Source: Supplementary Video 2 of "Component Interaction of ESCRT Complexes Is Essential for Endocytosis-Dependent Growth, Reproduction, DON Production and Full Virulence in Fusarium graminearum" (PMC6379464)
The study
The authors examine the ESCRT (endosomal sorting) proteins of this wheat head blight fungus, testing which components bind each other, deleting their genes, and tagging them with GFP to see where they are in the cell.

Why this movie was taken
It is part of the localization work, with one movie per tagged protein. This one is for FgVps28, an ESCRT-I component. GFP is fused to the C-terminus of FgVps28, under its native promoter, in the FgVPS28 deletion mutant. The frames show one conidium (asexual spore) as a single overlay panel. Green should be FgVps28-GFP; red should be FM4-64, a lipophilic dye taken up by endocytosis that can label plasma membrane, septa, endosomes and vacuolar membranes; yellow is overlap; grey is transmitted light (DIC). The caption does not state the colours or dye; these are inferred from the paper's matching still images. Confocal microscopy; printed clock 0 to 114.807 s; scale bar 10 µm.

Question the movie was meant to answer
Where is FgVps28-GFP in the living conidium relative to the FM4-64-labelled membranes, and does its position change over time?

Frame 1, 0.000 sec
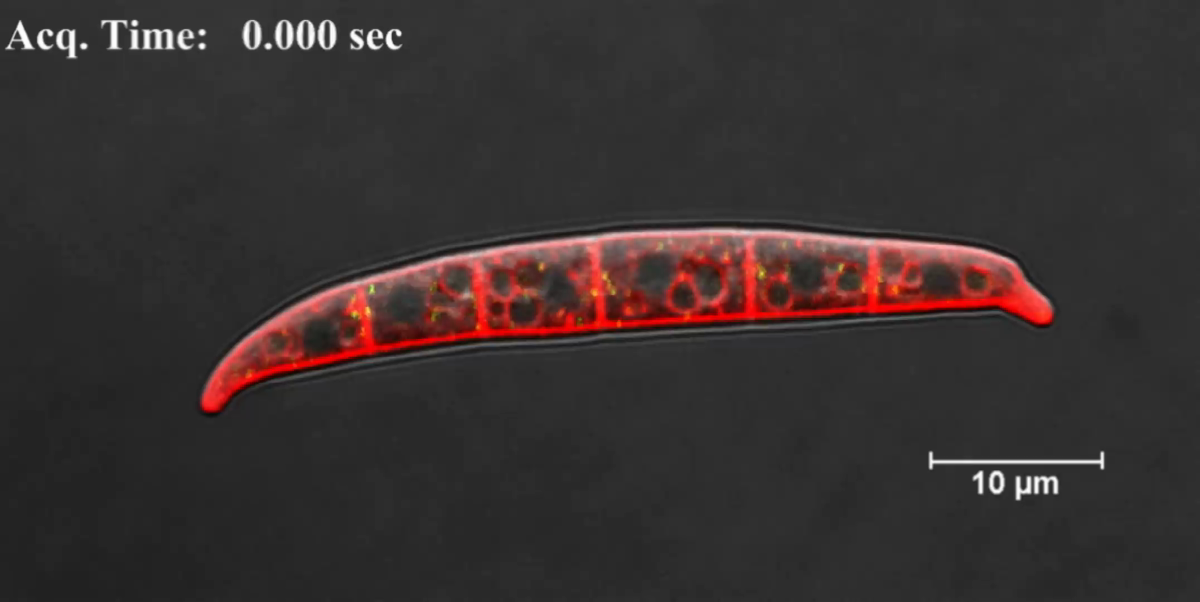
This Fusarium graminearum conidium is sorting membrane internally: FgVps28-GFP sits in small puncta, most of which coincide with FM4-64, as expected if ESCRT-I is gathered on endosomes. The spore is about 50 µm long, and five septa divide it into six compartments. FM4-64 strongly marks the plasma membrane and septa, and also rings round vacuoles and small cytoplasmic spots, so by now the dye has reached internal membranes. Each compartment also holds a larger dark body without a labelled rim, probably its nucleus, though no nuclear marker confirms this.

In yeast and animal cells, ESCRT-I, which includes Vps28, is recruited from the cytosol to endosomes, where it binds ubiquitinated membrane proteins. It works with later ESCRT complexes to bud this cargo into the endosome, and fusion with the vacuole then delivers it for degradation.

Here the FgVps28 puncta lie in the cytoplasm, several clustered beside septa and others against vacuoles, while the vacuolar rims and plasma membrane lack a continuous GFP coat. A few puncta show little FM4-64, perhaps because the dye has not reached those endosomes. Overlap at this resolution cannot prove a shared membrane; following whether both signals move together over the next two minutes will test it.

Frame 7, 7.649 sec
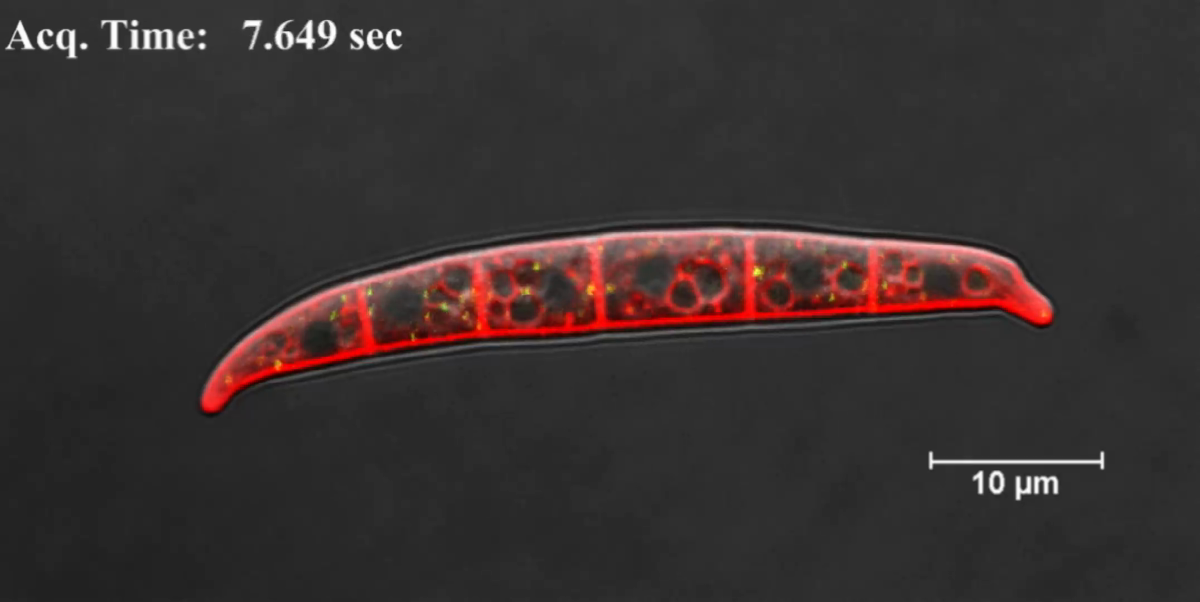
The FgVps28-bearing compartments are mobile, while the larger organelles around them hold still. Within two sampling steps of about 3.8 s, puncta shift by roughly a micrometre or less, or appear and vanish, whereas the septa, vacuoles and presumed nuclei barely move, so the spore itself has not drifted. In the compartment just inside the middle septum, a loose group of puncta first becomes a brighter elongated patch, then loses about three quarters of its GFP without moving closer to the septum, as a group on the septum's opposite face brightens. One punctum now sits between vacuoles in the compartment across that septum, and another shows near the plasma membrane farther along.

Most puncta still overlap FM4-64 in their new positions, which favours FgVps28 riding on endosomes over chance alignment. Small GFP-only spots may be endosomes that moved between channel exposures, if these were sequential.

In other filamentous fungi, kinesin-3 and dynein carry early endosomes in both directions along microtubules [PMC4148197]. These short shifts could be brief motor runs or jostling in crowded cytoplasm; the sampling is too sparse to track individuals, and some may simply have left focus.

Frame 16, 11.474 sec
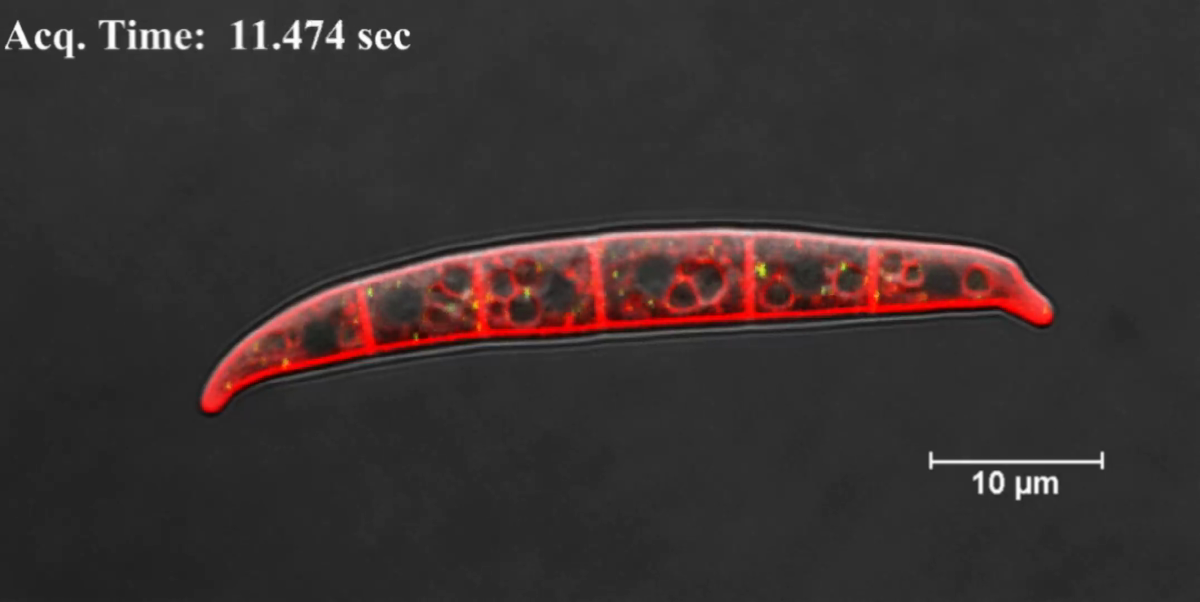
The FgVps28 compartments now show both movement and holding in place. Beside the middle septum, the bright group on the face toward the tapered end loses over 90% of its GFP within one 3.8 s step. The fainter patch on the other face has also gone, and separate puncta lie in the large compartment on that side, about 1–2 µm from where it was. These probably dispersed from that nearer patch, though they could equally have entered focus from another depth. Nothing here shows passage through the septal pore. In the compartment at the more tapered end, several puncta beside the presumed nucleus have also faded or left the focal plane.

Meanwhile, the punctum wedged between vacuoles, one beside the next septum toward the tapered end, and the cluster beside the far septum of the large compartment nearly hold position. These endosomes may be docked at vacuoles, tethered or simply confined between large organelles; docking could precede fusion, but no fusion is visible, and the vacuolar rims still lack a continuous FgVps28-GFP coat.

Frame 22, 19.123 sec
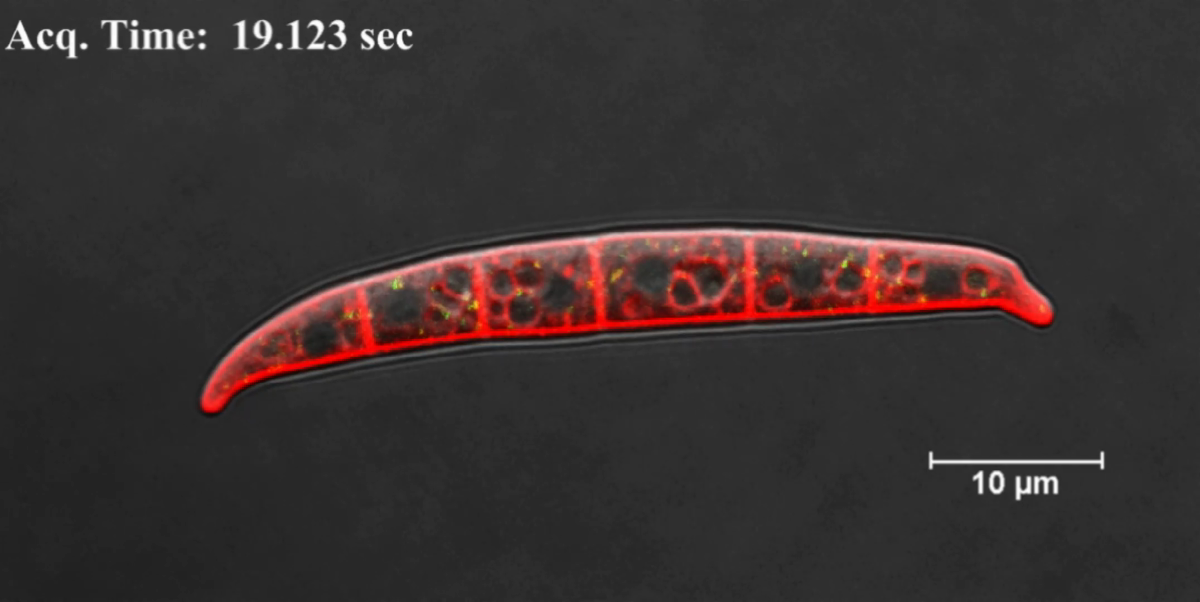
The FgVps28 compartments can switch from pausing to moving, so holding still need not be a fixed property of an endosome. The cluster beside the septum between the large compartment and the next one toward the blunter end had seemed held in place. It shrinks and shifts about half a micrometre away from the septum in one step, then is gone by the next, leaving only scattered puncta near the presumed nucleus. These may be its dispersed members, though some may have left focus.

At the middle septum the reverse occurs: puncta first line both faces, then an elongated FM4-64-positive patch lies about 1 µm inside the large compartment. Endosomes have probably regathered there, but fusion and pore crossing cannot be resolved.

Other endosomes still stay put. The spot beside the next septum toward the tapered end holds its place, and one punctum stays on the rim of a vacuole in the compartment where the cluster dispersed, as expected for docking or tethering. The rim gains no continuous FgVps28-GFP coat, so there is no sign of FgVps28 spreading onto the vacuolar membrane.

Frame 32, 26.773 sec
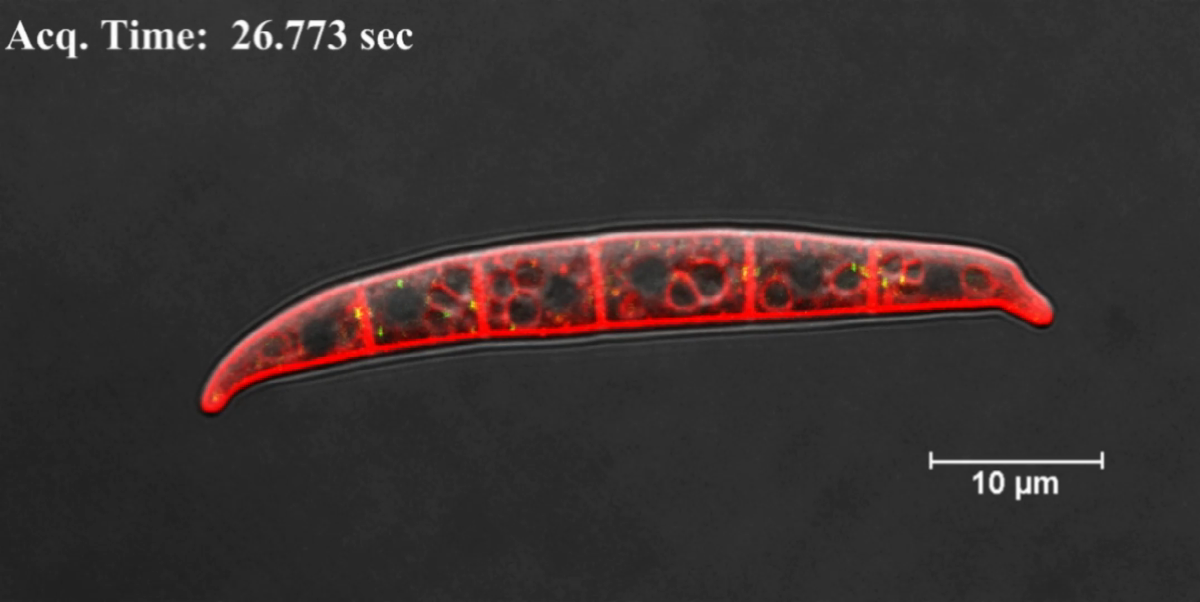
The FgVps28 endosomes gather at septa along the spore, which suggests that these places repeatedly collect them. In the compartment next to the large one, toward the blunter end, puncta spread between septum and presumed nucleus at 22.9 s. One step later an FM4-64-positive cluster lies against that septum, mostly on the large compartment's face, with a weaker group opposite, on the face where the earlier cluster dispersed. Puncta also concentrate beside the outermost septa toward both ends, and the spot beside the septum nearest the tapered-end pair of compartments still holds. Meanwhile the elongated patch inside the large compartment resolves into separate spots, then largely fades from view, so it was probably a transient grouping rather than a fused organelle. Microtubule transport with pauses near septa could explain this; exchange with other focal depths remains possible.

Vacuoles also change shape: the larger of the touching pair in the large compartment goes from a flared outline to a rounder one within a step, but the partition persists, so the two have not fused. Vacuolar rims still lack a continuous FgVps28-GFP coat.

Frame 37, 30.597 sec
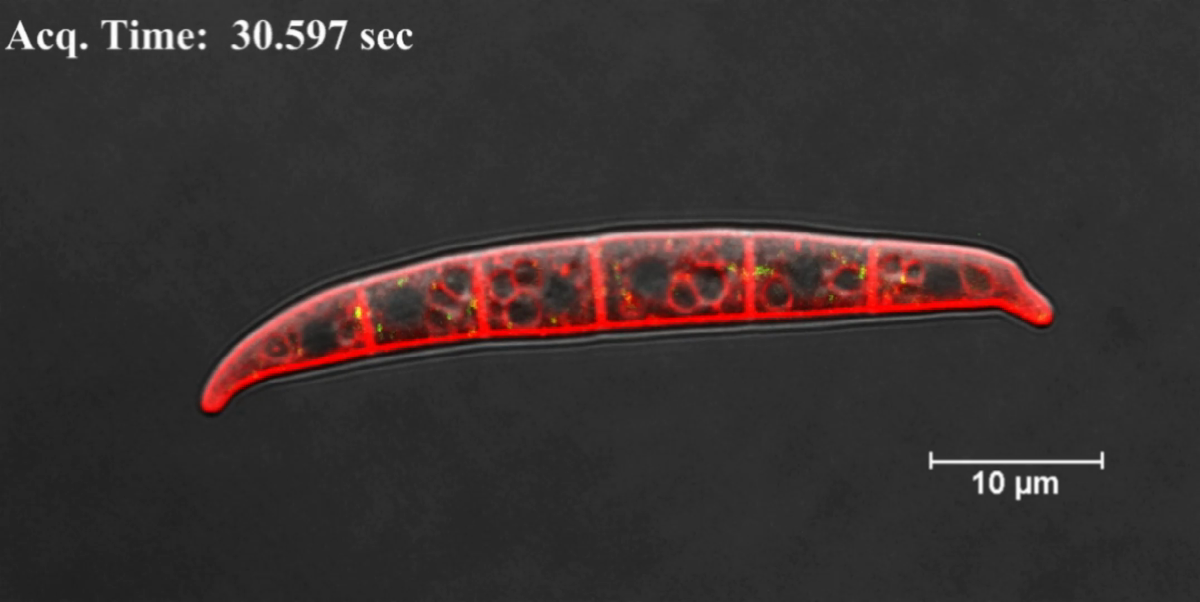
The FgVps28 endosomes now build up on the other face of the septum between the large compartment and its neighbour toward the blunter end. At 26.8 s most of the GFP lay on the large compartment's face. One step later about half of that is gone and spots sit farther from the septum, near the bigger vacuole, while GFP on the neighbour's face rises about fourfold as a streak roughly 1 µm long that reaches from the septum into the compartment. The streak could be one endosome moving during the scan or several in a row, probably along a microtubule. Its weaker FM4-64 overlap fits movement between exposures, or less dye. A loss on one face beside a gain on the other would also be expected from pore crossing, but no endosome is seen in the septum's pore, and two separate local movements would look the same.

In that neighbour, FgVps28 signal at the vacuole nearest the blunter end shifts from the rim facing the plasma membrane to the side facing the next septum. This could be an endosome sliding while tethered, or a different one arriving. Toward the tapered end, several puncta hold position, so movement remains local and intermittent.

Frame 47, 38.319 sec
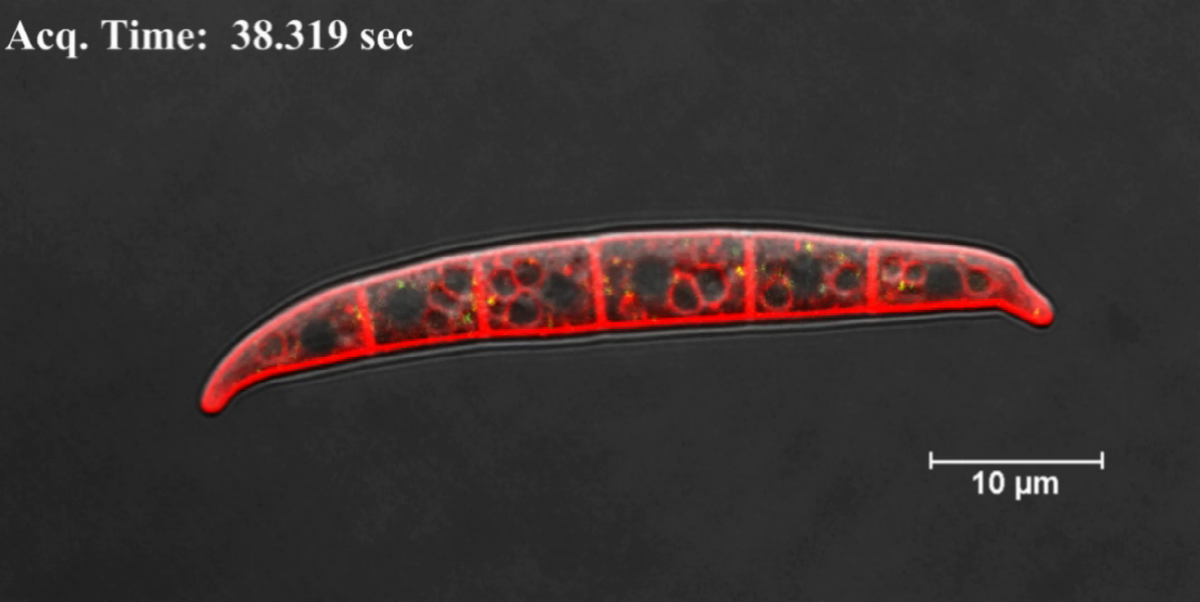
The FgVps28 endosomes pack against the septum between the large compartment and its neighbour toward the blunter end, then leave unevenly. At 34.5 s the neighbour's streak has become a compact group against the septum, so the streak may have been endosomes lined up or moving toward it. Spots in the large compartment also reach the opposite face. By 38.3 s the neighbour's group has lost over 80% of its GFP, leaving faint scattered puncta, some around the presumed nucleus, while FM4-64-positive spots remain just inside the large compartment. The two sides therefore need not behave in step. The remaining group gains less than a quarter of the signal lost opposite, so passage through the pore is not needed to explain the loss; local transport or a change of focal depth would suffice.

The signal at the vacuole nearest the blunter end in that neighbour persists through 34.5 s, then fades without the rim gaining a GFP coat. This fits temporary tethering of an endosome that then departs, though FgVps28 release into the cytosol is also possible.

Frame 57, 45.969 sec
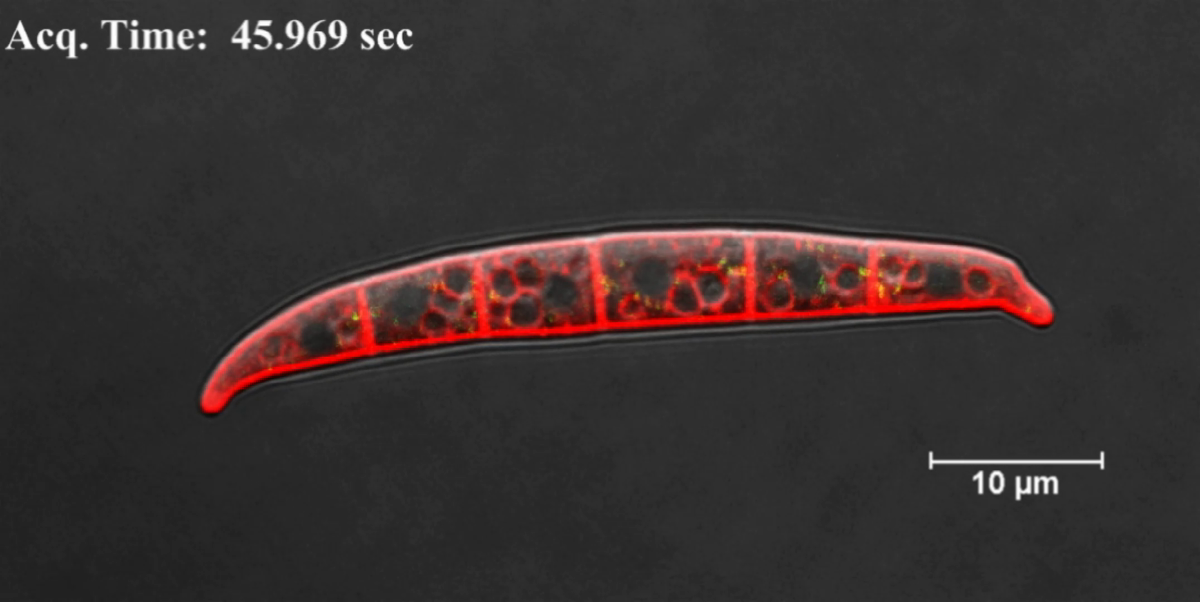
The FgVps28 endosomes keep redistributing within each compartment, and gathering shifts from one septum to another. Puncta now lie close to both faces of the septum bounding the blunter end compartment, where at 38.3 s most were a micrometre or two inside that end compartment. Toward the tapered end, the bright FM4-64-positive spot wedged between vacuoles and a septum loses over half its GFP by 42.1 s and partly recovers by 46.0 s. Spots that already lined the opposite face thin over the same two steps, and a group lies among vacuoles about 2 µm away from it. Both faces lose signal together, so this looks like separate local movements or focal changes rather than exchange through the pore, which was not seen.

In the large compartment, beside the middle septum, an FM4-64 patch opens into a ring about 1 µm wide. It is probably a small vacuole or enlarged late endosome entering focus, though swelling is possible. FgVps28 puncta lie nearby, but its rim, like those of the larger vacuoles, has no continuous GFP coat.

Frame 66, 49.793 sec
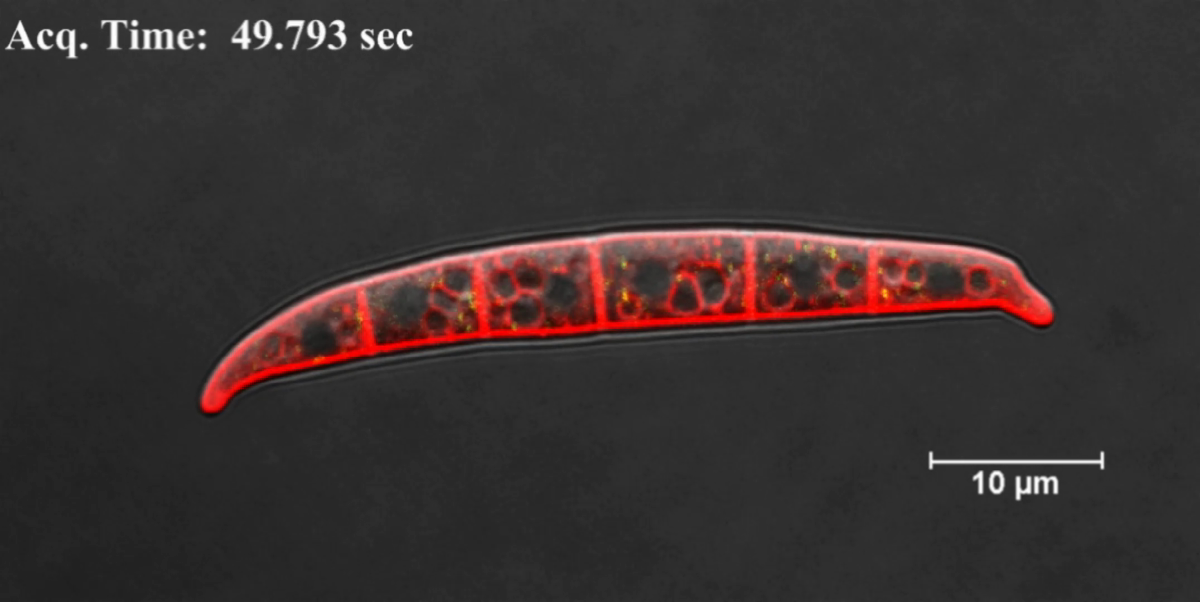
The FgVps28 endosomes clear from one septal face and collect elsewhere within a single 3.8 s step, so these gatherings remain short-lived. In the large compartment, the string of puncta between the bigger vacuole and the septum toward the blunter end is gone apart from small spots. In the neighbour across that septum, the GFP-rich streak beside the presumed nucleus disappears while an FM4-64-positive group appears about 2 µm away, near the plasma membrane. This could be the same endosomes after a short run, since the streak's weak overlap would fit movement between exposures, but arrival from another depth is equally possible. Puncta beside the blunter end compartment's septum thin on the neighbour's side, yet persist on the end side.

The touching vacuoles deform again, the smaller becoming teardrop-shaped, but the partition between them persists, so they have not fused. The small ring near the middle septum also persists, favouring a lasting vacuole or late endosome; FgVps28 puncta touch it without coating its rim.

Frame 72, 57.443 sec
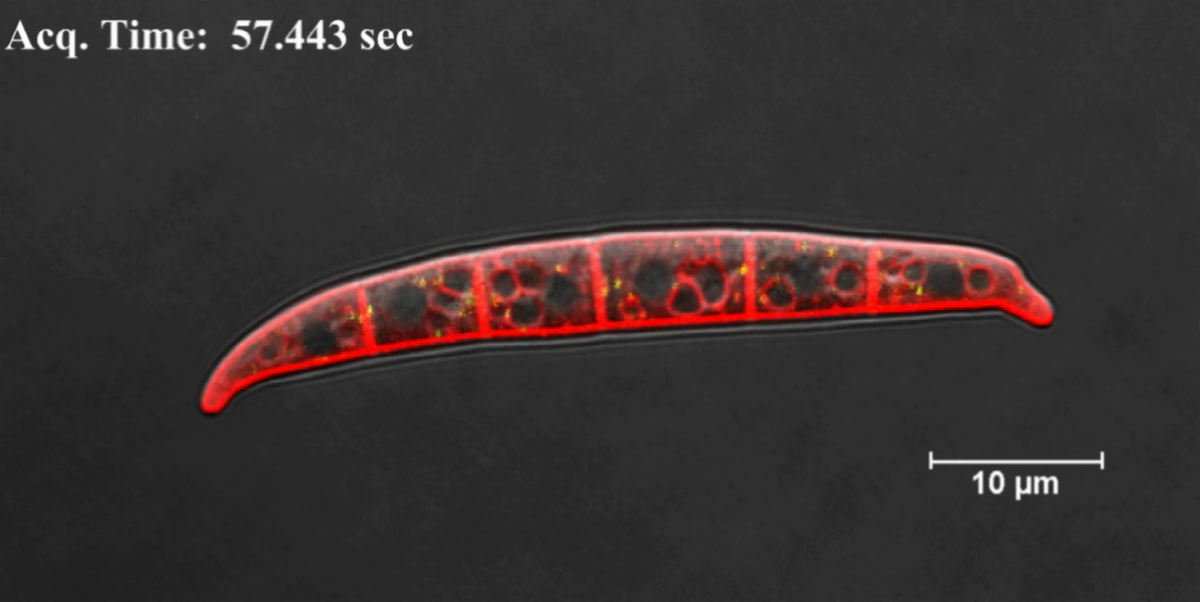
The FgVps28 endosomes again pause and move on independently in different compartments. In the blunter end compartment, a GFP-rich group appears between the vacuoles and the presumed nucleus by 53.6 s and holds there at 57.4 s, while the puncta at the septum thin and then mostly disappear. The groups are only about 2 µm apart and overlap in time, so endosomes probably moved inward piecemeal, although others may have entered focus.

At the septum between the large compartment and its neighbour, the large compartment's face that had cleared regains a bright FM4-64-positive spot by 57.4 s, about as strong as the one there at 38.3 s. This recurrence favours a preferred docking or confinement site. Puncta also gather across the septum, on the side of the neighbour's nearer vacuole that faces it; this is not the vacuole that held signal until 34.5 s. The rim still has no continuous GFP coat. The neighbour's group near the plasma membrane stays in place, as does a smaller punctum over the presumed nucleus, so pauses can last 8 s or more.

The smaller of the touching vacuoles rounds up again with its partition intact, so its teardrop shape was reversible deformation, not fusion.

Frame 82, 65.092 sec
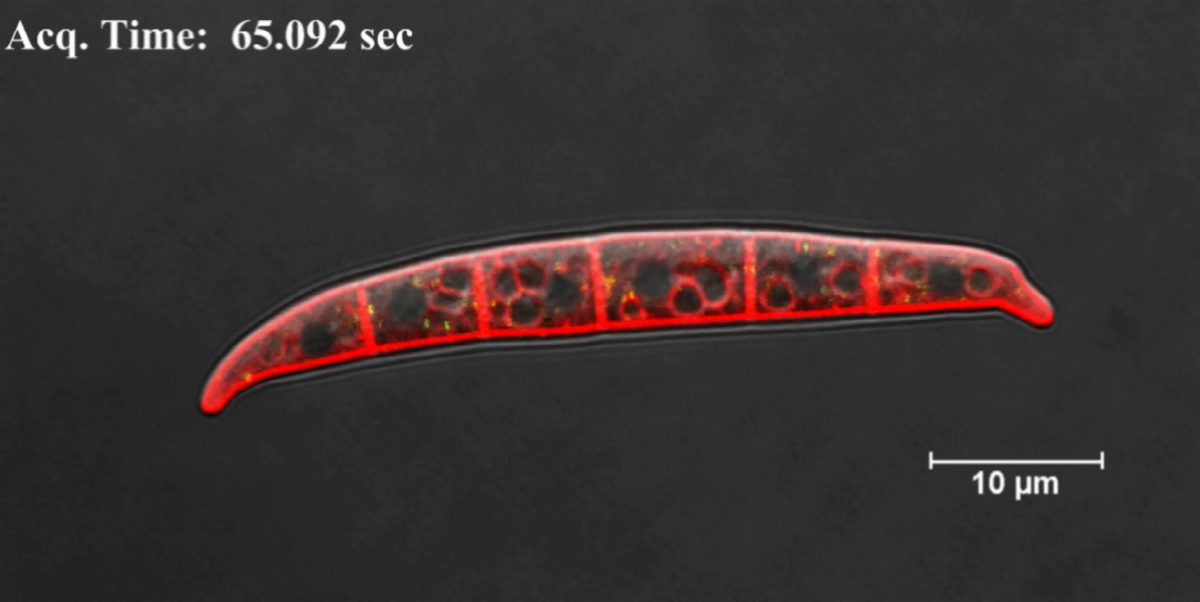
The FgVps28 endosomes leave the septal face where they had regathered, while others regroup on a small vacuole or late endosome. In the large compartment, the bright FM4-64-positive spot facing the blunter end lies about half a micrometre nearer the bigger vacuole by 61.3 s, then largely disappears. Across the septum, signal leaves the neighbour's vacuole side, passing through a phase of GFP-rich spots between rim and septum. The bigger vacuoles keep uncoated rims, so these look like brief contacts, although loss from focus is possible.

Near the middle septum, GFP on the small ring more than doubles over the two steps, and a compact group sits on its rim by 65.1 s, as one did at 49.8–53.6 s. This probably reflects endosomes docking or being tethered again; the ring stays separate from the group, so fusion is not shown.

Pauses can be long: the neighbour's group near the plasma membrane has held for about 15 s, though it is dimming, and the smaller punctum over the presumed nucleus has not moved. Meanwhile the inward group in the blunter end compartment thins and spreads but does not vanish.

